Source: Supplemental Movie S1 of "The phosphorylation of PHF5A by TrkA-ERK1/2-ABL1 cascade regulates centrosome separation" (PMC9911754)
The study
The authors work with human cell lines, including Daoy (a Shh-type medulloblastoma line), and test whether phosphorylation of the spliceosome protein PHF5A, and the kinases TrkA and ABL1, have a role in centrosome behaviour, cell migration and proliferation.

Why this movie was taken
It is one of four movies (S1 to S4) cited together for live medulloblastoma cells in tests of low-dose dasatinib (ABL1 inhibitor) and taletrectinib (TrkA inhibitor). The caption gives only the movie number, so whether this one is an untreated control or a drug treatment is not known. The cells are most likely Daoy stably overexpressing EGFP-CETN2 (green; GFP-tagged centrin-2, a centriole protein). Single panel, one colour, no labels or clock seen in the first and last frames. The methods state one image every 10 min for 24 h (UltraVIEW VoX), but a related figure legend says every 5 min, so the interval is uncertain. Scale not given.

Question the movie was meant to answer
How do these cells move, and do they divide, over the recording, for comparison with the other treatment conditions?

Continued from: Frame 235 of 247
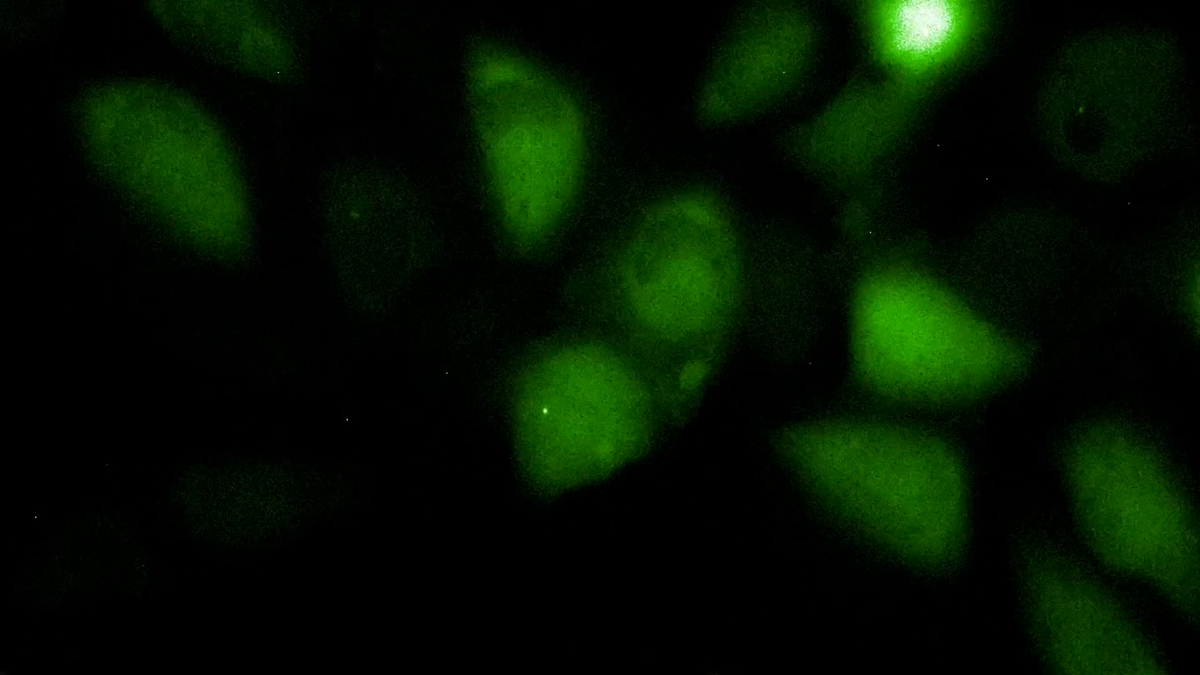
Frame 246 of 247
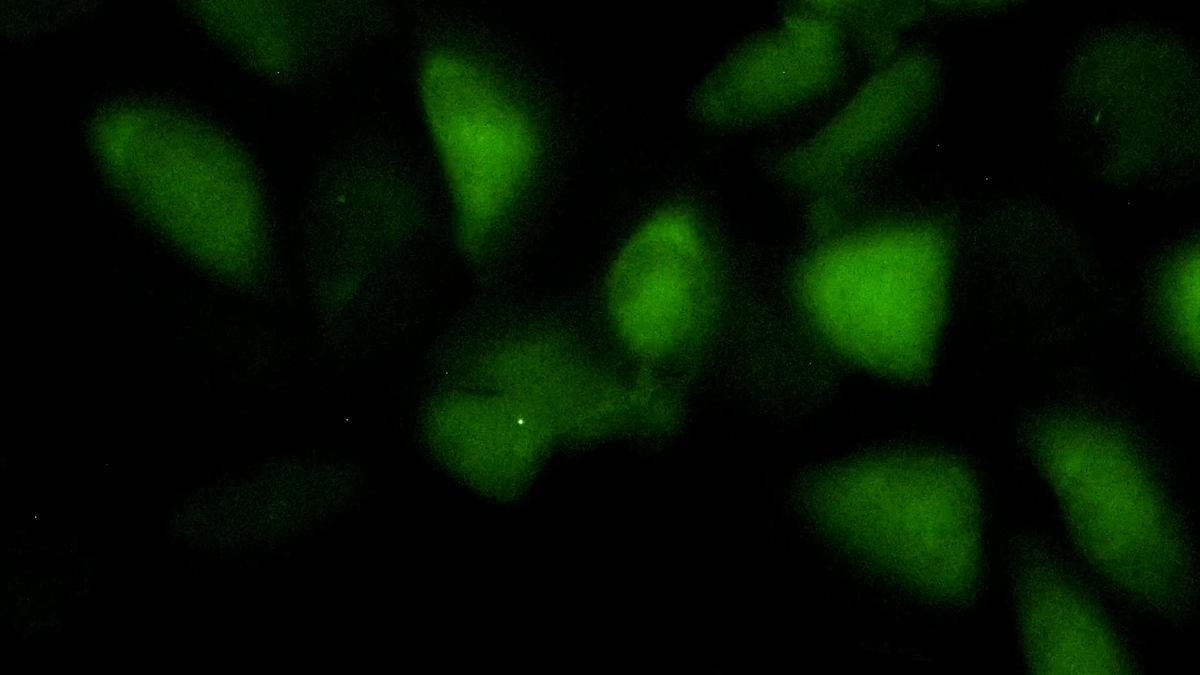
The cells end the recording mostly spread in interphase, with no visible division over these 45 to 90 minutes. The central cell flattens further from about frame 239 and by 246 is a broad, dim sheet with an arm reaching beneath the oval cell above it. This fits restored adhesion and actin-driven spreading. A dark slit now partly separates its thicker lobe from the sheet. It could be a fold or a border with an overlapping daughter, but only one centrosome-like focus is visible, so neither division nor failed cytokinesis is proven.

The brighter of the separated sisters draws in its pointed end by 239, then broadens into an angular shape as it shifts away, probably myosin-driven retraction followed by new protrusion. The gap to the dimmer sister widens. The oval cell compacts around its pale nucleus.

The far dim cell's void loses contrast after 239 and by 244 to 246 is only a dim patch open to the margin, more like a thin or uncovered area than a lasting vacuole. Its focus lengthens into a short streak, perhaps two centrioles or motion. The saturated round cell at the field edge gives way to ragged, dimmer lobes by 246; whether it divided, blebbed or moved away is unresolved.

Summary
These cells, probably Daoy, alternate between crawling and rounding. During crawling, actin probably pushes out thin sheets while myosin retracts the rear. During division, cells loosen, round, split and re-spread. Soluble EGFP-centrin-2 mainly reports cell thickness: when one cell rounded, its area halved while its total signal barely changed. Nuclei are usually a little dimmer than cytoplasm, and sharp foci that travel with dim cells are probably centrosomes.

Every fifth file frame repeats the one before, so the 247 frames hold 197 distinct images: about 16 h at 5 min or 33 h at 10 min, neither of them the stated 24 h. Most well-followed cells stay round for about 10 to 16 images before splitting. Five minutes makes that 50–80 min, nearer the 45 min average mitosis of seven human and mouse lines (PMC5077699), so I use it below.

Crawling and reshaping dominate until about 5.5 h (frame 84), although one cell rounds and probably divides near 4.5 h (frame 69). Several cells then round, with splits at about 6.8 h (frame 103) and 7.3 h (frame 111), and probable ones near 7 h (frames 104–111), 8 h (frame 121), 8.8 h (frame 133) and 10.3 h (frame 156). The pair from frame 111 flatten and lie side by side by 9.2 h (frame 139), then separate. The central cell rounds by about 12.8 h (frame 194), becomes lobed and apparently paired at 14–14.6 h (frames 211–220), then re-spreads without two daughters becoming distinct. Most cells are spread at the end.

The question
The movie answers this partly. The cells do move: one crawled about its own length by frame 51, and others repeatedly extended, retracted and changed direction, with no obvious shared heading. They also divide. Frames 109–121 show the clearest division and frames 139–194 its daughters separating; frames 102–104 show another. About five more are probable, with daughters overlapping, dim or partly out of view. The central cell at frames 187–246 stays ambiguous.

Speeds and division rates remain unmeasured because scale is absent, the interval is uncertain, and cells overlap or leave the field. Movies S2 and S3 also contain dividing cells, but treatments are unlabelled, so no effect of dasatinib, taletrectinib, TrkA, ABL1 or PHF5A can be read from this movie.

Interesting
1. After the first probable division, one daughter flattens while the other seems to stay round on top of it for about 10 h, then slides off and spreads (frames 83–230). Poor access to the surface or weak adhesion signalling could hold it round. I am moderately confident that these are sisters. Z-stacks with membrane and DNA markers would confirm the pair, and focal-adhesion markers would test the cause.

2. The central cell rounds and becomes lobed, then re-spreads with one visible focus (frames 187–246). Failed cytokinesis or mitotic slippage could leave a tetraploid cell, but blebbing or a daughter hidden by overlap is possible. Confidence is low. Z-stacks with DNA, tubulin and membrane markers would count nuclei, poles and daughters.

3. Most probable divisions fall within about 3.5 h (frames 103–156). Related cells could share cell-cycle timing, or light, medium change or drug could trigger rounding. Clustering is clear here, but chance is plausible in so few cells. Lineage tracking with a FUCCI cell-cycle reporter, across many fields and light doses, would separate these.

